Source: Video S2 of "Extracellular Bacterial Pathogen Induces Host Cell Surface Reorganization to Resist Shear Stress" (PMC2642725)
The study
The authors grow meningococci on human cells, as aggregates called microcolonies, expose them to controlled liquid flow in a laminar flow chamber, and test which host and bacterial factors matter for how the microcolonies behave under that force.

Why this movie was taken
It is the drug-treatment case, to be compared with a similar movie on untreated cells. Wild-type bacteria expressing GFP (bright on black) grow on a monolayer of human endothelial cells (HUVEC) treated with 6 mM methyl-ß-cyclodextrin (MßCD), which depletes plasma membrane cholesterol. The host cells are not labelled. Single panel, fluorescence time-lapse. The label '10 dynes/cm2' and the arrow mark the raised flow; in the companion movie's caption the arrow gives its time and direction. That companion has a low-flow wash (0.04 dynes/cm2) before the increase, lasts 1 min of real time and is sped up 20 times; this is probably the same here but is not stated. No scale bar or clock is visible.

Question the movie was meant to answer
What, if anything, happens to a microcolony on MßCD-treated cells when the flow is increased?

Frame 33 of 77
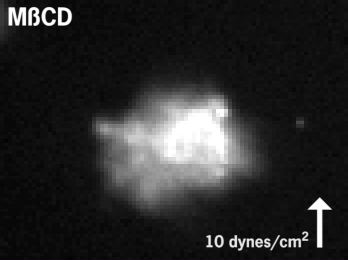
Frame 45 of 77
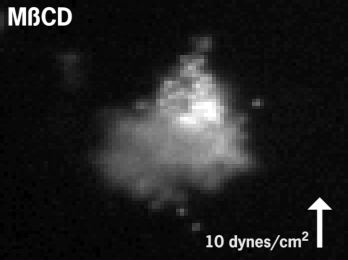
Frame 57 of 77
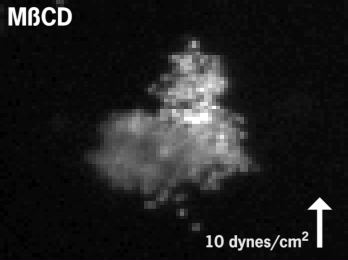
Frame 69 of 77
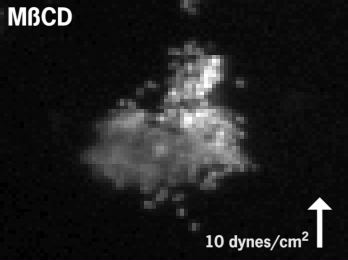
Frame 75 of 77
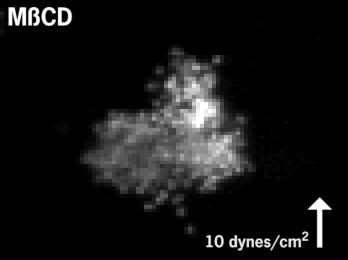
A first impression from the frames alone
Wedge tip stretches, loses its end and recoils upstream, apparently more than once. Seen: the tip draws out by frame 45, reaches far downstream at frame 55, is shorter at frames 57 to 60, lengthens again at frames 64 to 66, then is shorter at frames 69 to 72. A separate cluster lies farther downstream at frame 69. A faint tip spot at frame 55 is gone by 57, so the first cycle may also have shed a piece. Known: pilus-bound aggregates can behave like viscous or viscoelastic material. Inference: this resembles pinch-off, in which drag stretches a pilus-linked neck, the end breaks away and the remainder retracts. The shedding would then be episodic and produce small clusters able to seed new sites. Only about two cycles are visible, so a period cannot be claimed.

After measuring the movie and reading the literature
Trailing bacterial tip lengthens, then shortens
In one bacterial clump on cholesterol-depleted cells, flow draws out a trailing lobe whose tip lengthens and shortens; one piece appears to break off, but springing back against the flow is not shown.

The test that would separate loss of bacteria from recoil came out undecided. When the tip shortened most (66->69), between 20% and 103% of the lost tip signal also left the whole lobe, depending on boundary and normalisation, and the lobe total fluctuates by an SD of about 19k units when nothing shortens. I withdraw my earlier claim that loss explains about 75%.

What is seen is narrower. Under raised flow this one colony on cholesterol-depleted cells leaves a lobe trailing downstream. Only every third frame is a new image. The connected tip goes from row 52 (frame 51) to 37 (57), 45 (60), 25 (66), 41 (69) and 52 (72), smaller being further downstream. The base is fixed and blur does not reproduce the change. Earlier images at 45-48 are defocused, and the far tip at 55 is a faint separate spot. So the tip lengthens and shortens, but 3 turning points in 8 images are no more than a random walk gives.

One of three shortening steps has a visible separate cluster downstream (frame 69). It is cut by the image edge and cannot be matched to the lost piece. The whole-lobe signal falls in all three shortening steps, but also in one of four other steps.

One of three has an upstream shift of the bright mass (69->72). In the break step itself the mass moves downstream. An upstream shift also occurs at 60->63 while the tip is lengthening, so the shift is not specific to recoil. A thick tethered lobe tilting in flow would do the same, and single bacteria cannot be followed. Pilus linkage and retraction are untested.

The untreated wild-type and pilV movies show no drawn-out lobe, 0 of 2. There is no second treated colony.

The source paper reports progressive disruption to a monolayer, flattened colonies and fewer CFU, and draws bacteria leaving; Figure 1 shows untreated colonies unchanged. It does not describe tip behaviour in the parts read. Elongation with rear detachment is known from a biofilm simulation, and pilus-retraction-dependent release of meningococci under flow from cell experiments.

I therefore keep: lengthening and shortening are real in this colony; end loss is the likelier cause, at about 60%; recoil has about 10-15%. Periodicity and seeding are unsupported. Fast z-resolved imaging of many treated colonies, with pilT alongside, would settle it.

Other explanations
1. Recoil after pinch-off (elastic or pilus retraction), about 15%. For: 69->72 bright mass moves upstream 77->91; the mass balance cannot exclude it. Against: no upstream shift of the bright mass at 57->60 (92.6->91.5) or 66->69; an upstream shift of the brightest 10% (89.0->93.6) also occurs at 60->63, when the tip is lengthening. Single bacteria cannot be followed.
2. Tilting or flapping of a thick tethered lobe without net loss, about 20%. For: bright patch wanders both ways. Against: detached cluster at 69, and net flux fall in all 3 shortening steps, though within about 1-2 SD of the null. No z data, so untested.
3. Focus artefact, under 5% for 51-72; likely at 45-48.
4. Drift, bleaching or display scaling, under 5%: base fixed, left-body signal within 5%; frame 75 has another black level.
5. Pieces arriving from upstream and leaving again: cannot be excluded; lobe flux is about flat at 63->66 (0.4k), which favours rearrangement.

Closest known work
Nearest: PMC2642725 (opened), same movie; reports progressive disruption and departure of bacteria. Left as new: only the description of a drawn-out lobe whose tip lengthens and shortens, in one colony.
PMC9544383 (opened in passages): simulated biofilm elongates with flow, detaches at the rear and recovers 8-10% at once when flow stops; here flow is presumed steady and recovery is unproven.
PMC7909687 (opened in passages): meningococci need pilus retraction to detach from endothelial microcolonies under flow; counts, no shape.
PMC11735801 (opened in passages): streamers on Bacillus microcolonies in laminar flow, days.
PMC8132470 (opened in passages): liquid-like gonococcal colonies, simulation without flow.
PMC3683016 (opened in passages): single E. coli extend and return on type I pili as flow changes.
A meningococcal aggregate fluidity paper was searched for by its remembered title and not returned: a lead only.

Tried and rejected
Mass balance to separate loss from recoil: inconclusive, 0.20-1.03 for 66->69; 1.35-4.07 and 0.55-5.33 for the two smaller steps, where more leaves the lobe than the tip. Block matching: ambiguous. Turning points: no more regular than chance. Brightness match of the 69 cluster to the 66 piece: 15.5k versus 39.5k, cluster cut by the edge. Focus, drift and bleaching: rejected for 51-72. Seeding of new sites: not shown; the cluster is gone at 72. Not run: pilT, other shear values, z-resolved or faster imaging, none available.

